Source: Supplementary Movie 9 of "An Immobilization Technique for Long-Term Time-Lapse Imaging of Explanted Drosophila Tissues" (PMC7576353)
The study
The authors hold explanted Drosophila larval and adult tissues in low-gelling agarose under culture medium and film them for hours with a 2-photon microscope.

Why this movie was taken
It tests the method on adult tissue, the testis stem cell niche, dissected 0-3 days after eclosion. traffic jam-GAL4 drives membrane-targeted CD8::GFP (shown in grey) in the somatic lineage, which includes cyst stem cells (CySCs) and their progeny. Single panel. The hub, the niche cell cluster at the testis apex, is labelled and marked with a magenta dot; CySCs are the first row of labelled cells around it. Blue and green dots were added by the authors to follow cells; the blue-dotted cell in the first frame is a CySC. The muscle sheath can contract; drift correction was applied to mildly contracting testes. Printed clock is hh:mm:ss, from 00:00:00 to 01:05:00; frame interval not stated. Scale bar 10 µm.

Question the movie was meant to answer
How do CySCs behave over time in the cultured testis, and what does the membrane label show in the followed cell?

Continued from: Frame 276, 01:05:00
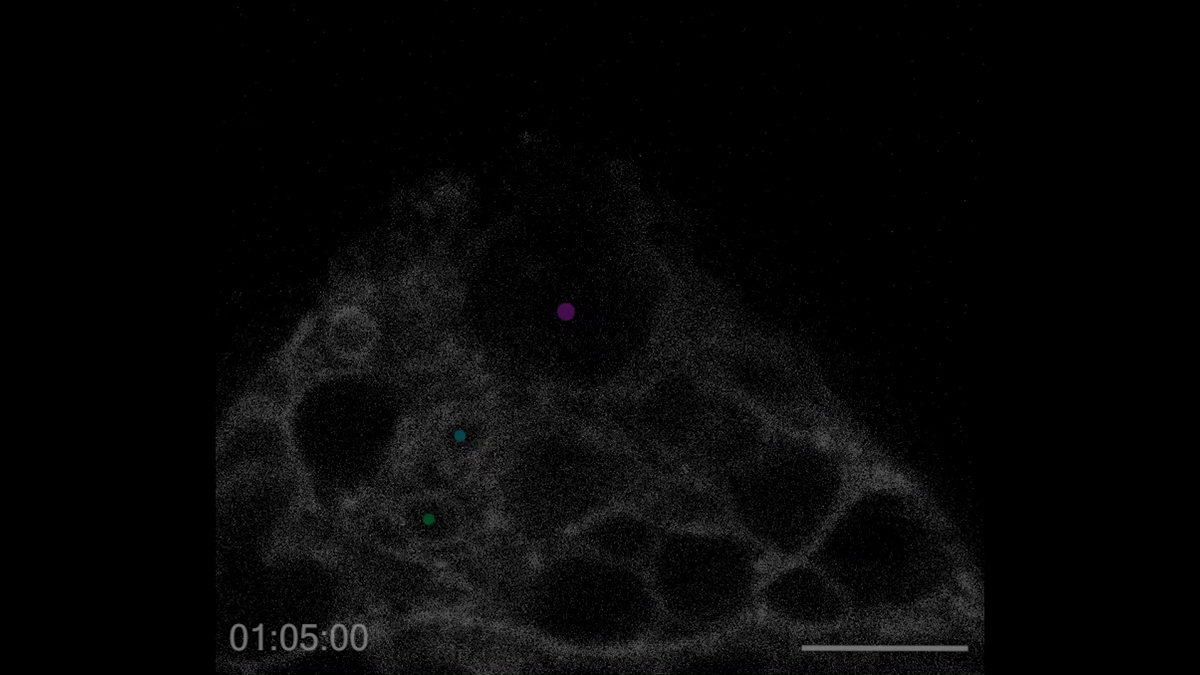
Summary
The testis apex houses two stem cell lineages around one hub. From other work, hub signals maintain both the germline stem cells and the CySCs, whose non-stem daughters wrap germ cells. Here traffic jam-driven CD8::GFP outlines somatic membranes around unlabelled germ cells. From 00:00 to 00:15 the followed CySC stayed about 14 µm from the hub marker, with one round, dark interior, probably its nucleus. From 00:20 the apex deformed, probably through sheath contraction or depth shift. Between 00:25 and 00:35 the interior became angular and elongated toward the hub but kept a dark core inside a labelled border, consistent with a nuclear envelope retained in mitosis. Only at 00:40–00:45 did label fill it, as the CySC probably divided along the hub-to-body axis, with one daughter near the hub border, about 8 µm from the marker, and the other at about 15 µm. By 00:55 each daughter had a small labelled ring, probably a rebuilt nucleus. At 01:05 both remained behind the hub, about 5.4 µm apart.

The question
The followed CySC stays in the cultured niche and probably completes a division within 65 minutes. The membrane label shows more than the cell surface: it probably follows the nuclear envelope and its ER, round at 00:00–00:15, angular and stretched but still enclosing a dark core at 00:25–00:35, gone as a distinct border at 00:40–00:45, and back as two rings by 00:55. Another CySC in the same study follows this order, with a diamond-shaped envelope in mitosis, and in neuroblasts CD8::GFP marks an envelope that persists through semi-closed mitosis (PMC8491657). The daughters' identification leans on the authors' dots, because no clear furrow, chromosomes or spindle are visible and the section shifts. Abscission, hub contact and daughter fate are unresolved, and one cell cannot establish how CySCs generally behave or that culture supports a full cycle.

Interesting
The hub-side daughter lies about 8 µm from the hub marker at 00:45 but about 10 µm at 00:55–01:05. This could reflect spindle repositioning toward the niche, then nuclear recentring. Confidence is moderate, because the hub also shifts. Image tubulin and histone reporters in 3D, with hub and tissue landmarks, and disrupt spindle anchoring.

The CySC interior stays at about 40% of its border's brightness for at least ten minutes of apparent mitosis, then rises to 70% and 90–100% within ten more. A retained envelope may confine the spindle until anaphase, then be remodelled around the daughters. Confidence is moderate, because oblique cuts look similar. Combine CD8, lamin and histone reporters at shorter intervals, and test lamin depletion.

The hub marker moves about 1.7 µm tipward as the apex narrows at 00:20, then about 4 µm bodyward by 00:30 as the apex blunts and mitotic signs appear. Sheath force may reposition niche cells; a link to division is speculative, and drift correction limits confidence in the displacement. Image sheath muscle and hub volumetrically, relax or stimulate contraction, and compare division timing and orientation.

